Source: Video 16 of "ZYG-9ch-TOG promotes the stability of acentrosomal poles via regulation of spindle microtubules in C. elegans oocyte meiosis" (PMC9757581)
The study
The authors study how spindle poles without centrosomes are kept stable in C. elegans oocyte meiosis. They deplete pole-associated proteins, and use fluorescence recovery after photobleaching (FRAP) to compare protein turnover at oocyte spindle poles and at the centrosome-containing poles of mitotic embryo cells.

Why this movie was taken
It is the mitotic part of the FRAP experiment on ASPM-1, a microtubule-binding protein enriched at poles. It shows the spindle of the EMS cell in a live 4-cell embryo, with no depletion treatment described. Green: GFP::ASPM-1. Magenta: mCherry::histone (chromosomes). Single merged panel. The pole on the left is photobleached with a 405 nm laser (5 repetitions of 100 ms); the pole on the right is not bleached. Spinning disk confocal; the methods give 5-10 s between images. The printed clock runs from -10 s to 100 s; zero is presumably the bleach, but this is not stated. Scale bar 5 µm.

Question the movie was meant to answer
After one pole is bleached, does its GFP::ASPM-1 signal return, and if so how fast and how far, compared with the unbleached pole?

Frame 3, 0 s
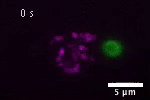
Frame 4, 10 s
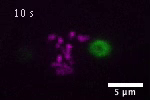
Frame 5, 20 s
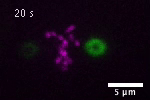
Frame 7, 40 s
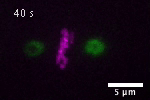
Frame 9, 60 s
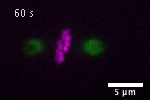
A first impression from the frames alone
ASPM-1 refills the spindle-facing half of the centrosome first. Frames: by 20 s the returning ASPM-1 is about a third brighter on the chromosome side, and by 40 s about one and a half times as bright. The pole was nearly even before the bleach, and the partner is not biased at 20-30 s. Established: ASPM-1 binds microtubules and gathers near minus ends with LIN-5 and dynein. Inference: a centrosome may hold two ASPM-1 populations, one exchanging quickly on newly formed spindle microtubules and a slower one on astral or scaffold-associated sites. Newly assembled binding sites on the spindle side, or poleward delivery, would look the same. A single recovery half-time for the whole pole would then mix different processes.

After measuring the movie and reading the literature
New ASPM-1 favours one side of a centrosome
In the one worm embryo cell filmed, the pole protein ASPM-1 returning to a bleached spindle pole filled mainly the side facing the chromosomes, and the unbleached pole later became lopsided in the same direction, so the pattern may reflect docking sites shifting as the spindle forms, which was not tested.

First, what is missing. There is one cell, no tubulin label, no perturbation and no half-pole bleach, so the cause of what follows is untested.

ASPM-1 sits at spindle poles, where microtubule minus ends gather. After one EMS pole was bleached, ASPM-1 came back mainly on the side facing the chromosomes. The inner-to-outer ratio was about 1.05 before the bleach and 1.29 to 1.67 in 10 of 10 recovery frames of the one pole; moving the region a pixel against the effect leaves at least 1.14. The pole showed no signal at 0 s. In the ZYG-9 movie the recovering pole stayed even in 9 of 9 readable frames. That control is partial: when I planted a 1.5-fold bias in those small poles it read as 1.18 against 0.93 without.

The first reader noted that the partner is even at 20-30 s. It does not remain so. From 50 s it turns into the same spindle-facing crescent, reaching 1.51 at 100 s, because its outer half falls by about 40% while the inner half holds. So the whole distribution may be shifting as scattered chromosomes become a plate. New protein would show the new pattern early, and the unbleached pole only after old protein has been replaced. Fits to each half agree in direction: half-times 49.8 and 48.4 s, plateaus 0.91 and 0.64. The inner half refills further; whether it also refills faster is not resolved, since the rate ratio could lie anywhere from about 0.56 to 1.49.

Several measurements go against this reading. A single rate with the partner's history predicts 0.95-1.16 at 20-40 s, where 1.29-1.54 was seen, and fails at 10 s as well. Old protein disappears slightly faster from the inner half, with an interval that just excludes zero, unless the poles' brightness difference is scaled out. Halves normalised to the partner still differ at 90 s, 0.93 against 0.72. Delivery from the half-spindle could add the early excess: the oocyte movie hints at it and fly Asp streams poleward, though worm mitotic flux is nearly absent. Two populations, the first reader's idea, are not excluded. I put redistribution at 45%.

The paper gives one whole-pole curve, 38.7 s, n = 12. Fig 7C appears to show this same cell rotated, with the crescent uncommented. The nearest paper I opened is the ASPM review. What is left as new is small: uneven refill and a late partner crescent in one worm cell. Splitting the poles in the authors' other mitotic recordings would test it.

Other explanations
1. Poleward delivery from the half-spindle, about 28%. For: the early bias exceeds the one-rate prediction; in oocyte S15 the weak first return at 15-25 s peaks about 25-28 px from the chromosomes and reaches the pole position, 34 px, by 45-60 s; fly Asp streams poleward. Against: no moving particles resolved; flux is near zero in worm one-cell spindles.
2. Two ASPM-1 populations with different exchange rates (first reader), about 15%. For: uneven normalised recovery at 10-40 s and the slightly faster inner loss. Against: fitted half-times do not differ detectably, though the interval allows 1.5-fold or more; it does not by itself give the late partner bias.
3. Geometry, tilt, focus, haze or differences between the two poles, about 12%. For: one cell, poles move and rotate, z unknown, off-axis crescent, bleached pole about 25% brighter before. Against: both poles bias inward though facing opposite ways. ZYG-9 stays even, but this control is weak: a planted 1.5-fold bias read as only 1.18 there against 0.93 unplanted, and 1.25-fold as 1.07. It argues against a 1.5-fold artefact, not a small one.
4. Uneven bleaching: unlikely, no signal at 0 s and the bias lasts 100 s.

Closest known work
Nearest, PMC10047693 (ASPM review; passages opened): fly Asp-GFP streams along spindle microtubules into the polar pool. Same protein family and spindle-side entry; differs in species, and no half-pole recovery in the passages read.
PMC9757581 (source; passages opened): same data, whole-pole recovery only.
PMC5437269 (passages opened): worm one-cell spindle; tubulin half-time about 21 s in metaphase, bleach mark barely moves. Not ASPM-1.
PMC2988714 (passages opened): human ASPM forms a microtubule-dependent ring around the centrosome core; no recovery by side seen.
PMC5706958 (passages opened): NuMA is quickly recruited to new minus ends; other protein and cell.
PMC5053539 (passages opened): ASPM-1-LIN-5 anchors GPR-1/2 at worm centrosomes; no recovery by side.
PMC6684319 (passages opened): inner and outer spheres of worm centrosome material; radial, not spindle-facing.
Left as new: the uneven refill and the partner's late crescent, in one cell.

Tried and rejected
Disc-plus-gradient fit dropped as degenerate. Incomplete bleaching rejected. My own first claim that both halves turn over at the same rate was withdrawn after bootstrap: allowed, not shown. ZYG-9 as a full negative control was downgraded after planting a known bias; its 0 and 10 s values are noise at 2-3 grey levels. First S15 profile, contaminated by the scale bar, redone. Fig 7C as a second cell rejected.

